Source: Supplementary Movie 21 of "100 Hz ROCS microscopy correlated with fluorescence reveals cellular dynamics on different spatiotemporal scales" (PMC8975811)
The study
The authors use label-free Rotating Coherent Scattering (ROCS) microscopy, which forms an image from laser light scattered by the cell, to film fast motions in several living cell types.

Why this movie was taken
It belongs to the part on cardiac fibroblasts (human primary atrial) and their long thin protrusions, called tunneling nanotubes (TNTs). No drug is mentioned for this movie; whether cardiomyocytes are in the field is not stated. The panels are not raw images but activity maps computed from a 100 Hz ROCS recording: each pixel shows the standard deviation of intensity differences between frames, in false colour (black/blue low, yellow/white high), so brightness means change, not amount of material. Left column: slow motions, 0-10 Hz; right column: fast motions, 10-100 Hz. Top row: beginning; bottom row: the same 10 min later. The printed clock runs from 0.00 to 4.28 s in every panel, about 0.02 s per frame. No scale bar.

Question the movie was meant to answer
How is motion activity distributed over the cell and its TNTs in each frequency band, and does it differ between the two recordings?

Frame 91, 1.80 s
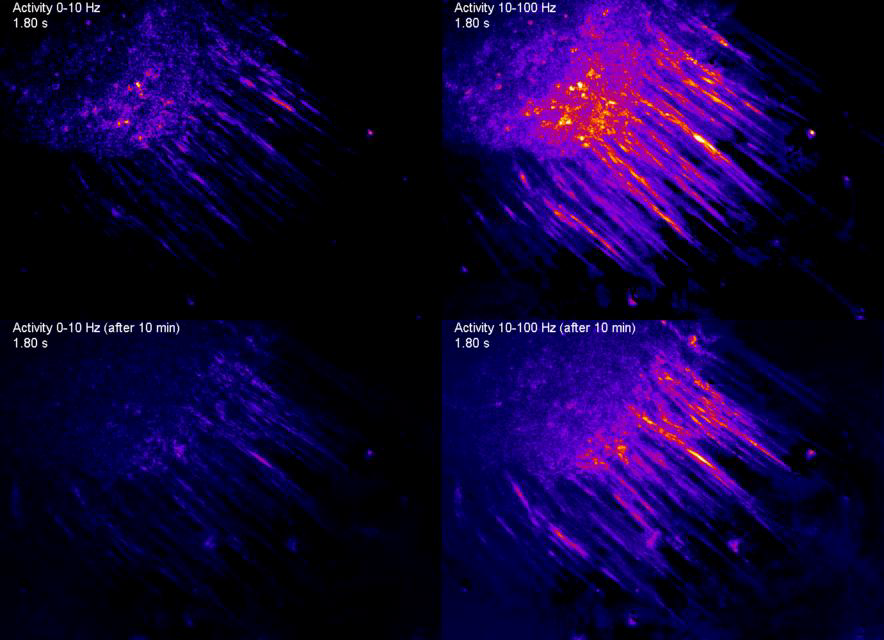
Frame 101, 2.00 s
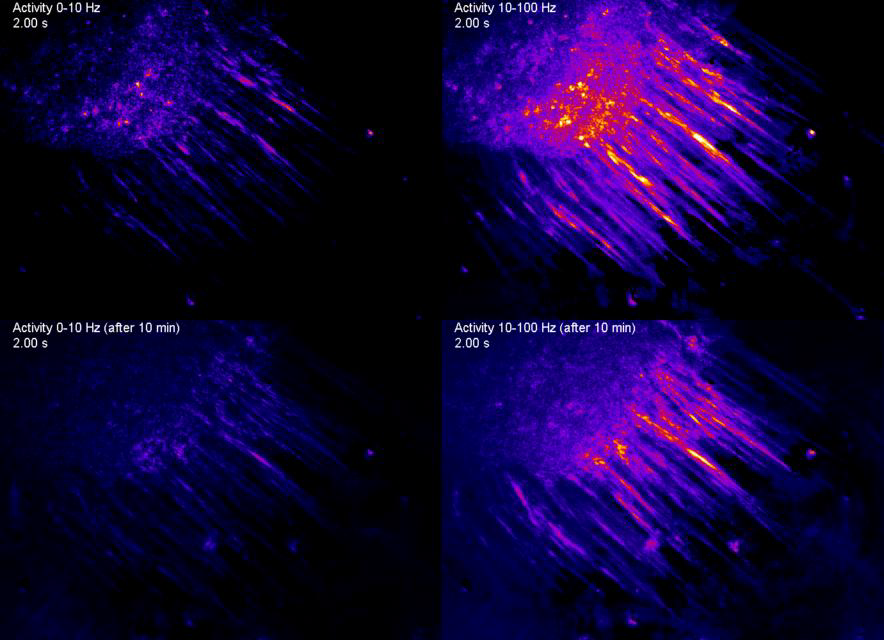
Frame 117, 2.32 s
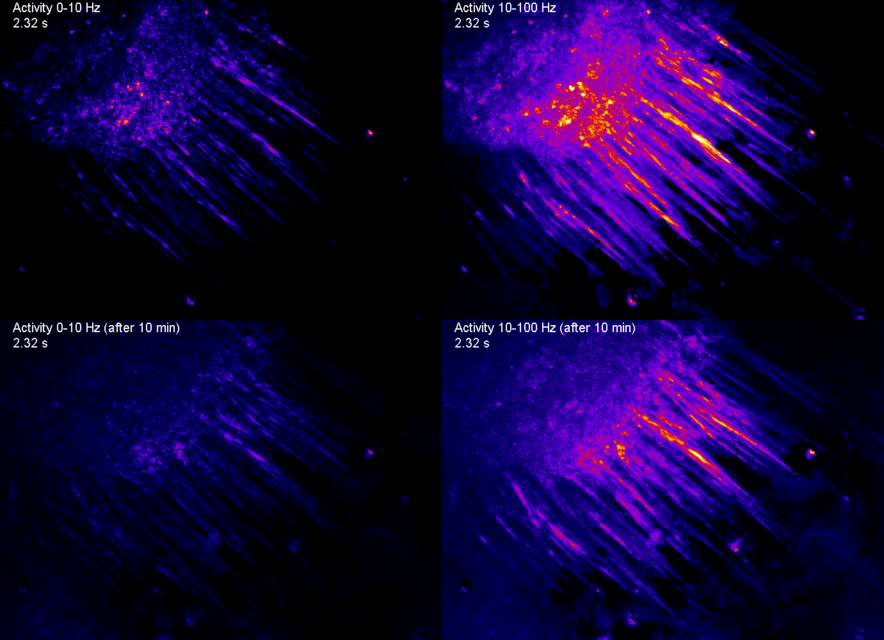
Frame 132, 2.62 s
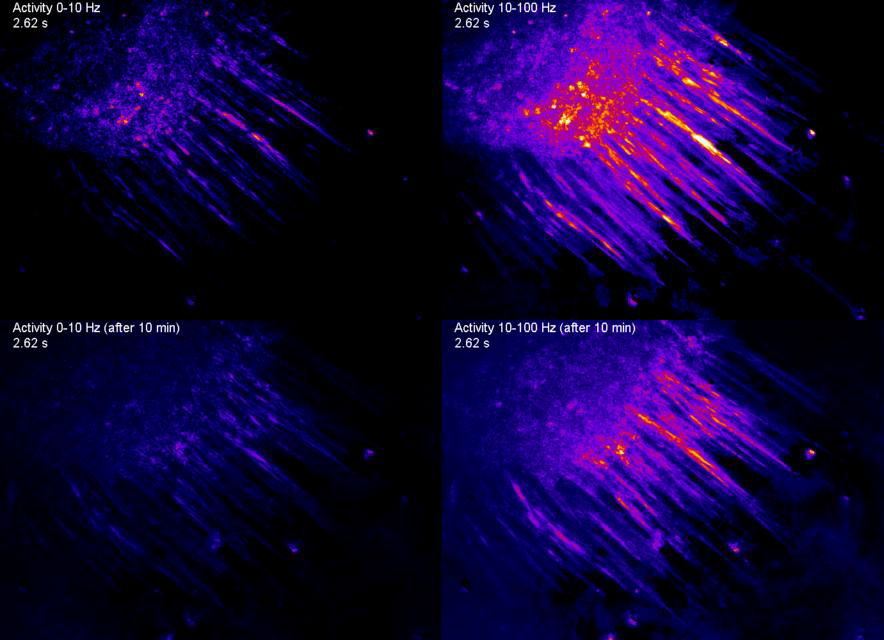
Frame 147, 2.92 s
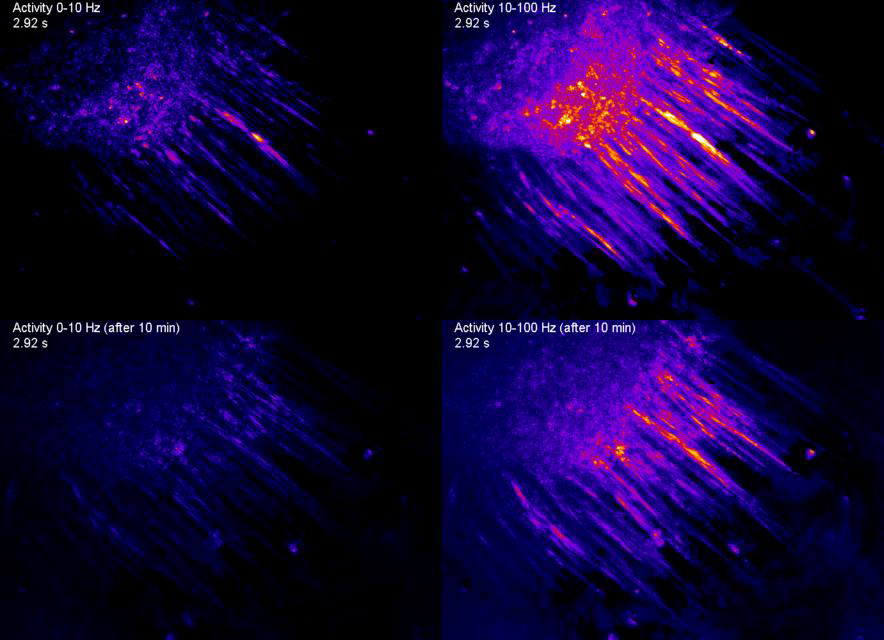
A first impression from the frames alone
Stepwise recruitment of a neighbouring tube segment on the cell-body side, leaving a two-lobed active stretch. Seen: until about 1.8 s only the outer segment of this tube is intense. The inner segment is strong by about 2.2 s (frame 111) and stays strong to the end, far longer than the roughly 0.15 s fast window. A less active gap remains in place between the two lobes from about frame 141 to 215. Inference: this looks more like a lasting local change of state than another burst. A tube losing a surface attachment on its inner side would free a second span, and a remaining attachment would form the quiet gap. If so, release progressed toward the cell body. A vesicle lodging in the inner segment, or that segment moving to a steeper part of the interference contrast, could look the same.

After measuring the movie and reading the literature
A neighbouring stretch of nanotube starts flickering
In a 4-second film of one heart fibroblast, one 1.5-micrometre stretch of one thin protrusion became strongly active over about a second, beside an already active segment, and stayed so to the end; the film cannot say whether it came loose, shifted, or only changed its optical contrast.

The decisive test cannot be run: raw 100 Hz images of the event are not public. Supplementary Movie 20 is the raw first second of this recording and ends before it. What follows concerns one tube in one cell.

The movie maps how strongly each point of a cardiac fibroblast and its thin protrusions changes brightness at 10-100 Hz. The first reader saw a tube with one hot segment gain a second one on its cell-ward side at about 2 s, with a quieter gap between.

The event is real. Activity of the inner 1.5 um rises from 111 to 163 on a 0-255 scale and stays high to the end, while the field mean is flat. It ranks first of 433 overlapping segments. It is not alone: the recording has two sites of lasting rise above 30%, starting close in time but 3 um apart, and four sites of lasting fall; the later recording has none. The rise is a ramp of about 0.9 s, not one step. It starts nearest the gap and spreads cell-ward, as the reader inferred. The gap stays in place but is not newly quiet; its neighbour climbed past it. Ten minutes later the inner excess is gone.

The cause is untested. Before the event, the hot outer lobe flickers mainly in brightness: 81% amplitude, 15% sideways, about 19 nm. Injected 20-40 nm sideways jitter is read correctly, though 80 nm is partly misread as brightness. Integrated brightness still varies 26% over +-0.5 um. Height fluctuation or interference between strands fits this better than sideways swinging. The inner stretch holds at least two strands, and slow-band activity doubles during the transition. Against a simple repositioning, the activity ridge shifts in only part of the stretch. I favour a local rearrangement of strands or height, at 40%.

Release from an attachment is 25%. For it: the cell-ward spread, and antiphase flicker of gap and outer lobe in the first second (r = -0.51), a value reached at none of 103 grid sites. Against it: the grid did not recover the antiphase at this tube, so it depends on placement; the gap is not immobile; and the lobes do not co-fluctuate afterwards. A contrast fringe would give the same reversal, and a purely optical change is also 25%.

The paper shows time-averaged maps, cross-tube profiles and the 10-minute decline. Its caption says activity changes within 4 s, but does not describe this event. Searches found no matching report. What is left as new is a single, unexplained, local change.

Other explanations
1. Loss of an attachment on the inner side, a remaining one forming the gap (the reader's idea), 25%.
FOR: the rise spreads cell-ward from the gap side, 46 to 22 px in about 0.2 s; lasting; the gap keeps its place. In the first second, flicker in gap and outer lobe is antiphase (r = -0.51, permutation p < 0.0002; inner against outer -0.38), as a pivot could give; with the same spacing on a grid of 103 sites none reached -0.5 and 4 reached -0.3.
AGAINST: that same grid did not reach -0.45 at this tube either, so the antiphase depends on exact placement; it precedes the event; the gap is not still (about 10% raw flicker; ordinary activity); inner and outer do not co-fluctuate beyond chance afterwards (r = 0.09 late); no abrupt step; another tube rose at the same time; no adhesion marker.
2. Purely optical change: the stretch drifts onto a steeper part of the evanescent or interference contrast, 25%.
FOR: brightness flicker dominates in the outer lobe; the sign reversal near 62 px also fits a contrast fringe.
AGAINST: no field-wide focus drift (flat mean; rises and falls at different times). Not otherwise testable.
3. Vesicle or cargo lodging, 5%.
AGAINST: active stretch over 1 um long, no compact moving spot.
4. Chance run of bursts or display artefact, 5%.
AGAINST: first of 433 segments, far longer than the window, no repeated frames.
FOR: chosen after looking; 5 other sites change lastingly by comparable fractions.

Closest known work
Nearest: PMC8975811 (source, opened): same cell and movie, thermal TNT fluctuations and their decline over 10 min. Left as new: one stretch of one tube changing activity lastingly within about 1 s beside a fixed less active point, with the rise spreading cell-ward.
PMC4964612 (ROCS 2016, passages opened): TIR-ROCS of macrophage filopodia with a fast sideways bend and fluctuating cortical signals; different cell, no along-tube onset.
PMC8960877 (passages opened): filopodia actively twist, coil and buckle; different method, no 100 Hz activity lobes or segment switching.
PMC4167701, PMC6689027 (search abstracts only, not opened): adhesion of filopodia and its turnover; plausible basis for release, no fluctuation readout.
Eight searches gave no report of a nanotube span switching fluctuation state; a limited search of titles and abstracts.

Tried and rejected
- Whole-field focus, illumination or display change: rejected; field mean flat after frame 1, no duplicate frames. Frame 1 alone is globally high (58 against 45) and the first 10 frames were left out of field-wide tests.
- Wrong clock: rejected by matching movie 20 (individual matches are weak, r 0.1-0.28, but ordered for starts of 32 raw frames and later; earlier starts mostly did not match).
- Single abrupt step: rejected, 0.9 s ramp.
- New quiet gap: rejected.
- State lasting 10 min: no excess left.
- Both lobes as one coupled span: no correlation beyond a shift null.
- Consistent sideways shift of the activity ridge: not found; only part of the inner stretch shifts.
- Antiphase flicker as a general property of these tubes: 0 of 103 sites at -0.5.
- RGB inversion of the colour table: large errors in about a tenth of pixels; luma used.
- J774 movies 8 and 9: different cells, activity recomputed from compressed display frames; movie 8 shows lasting rises, with brightness gains at the sites sampled, movie 9 none. Weak evidence.

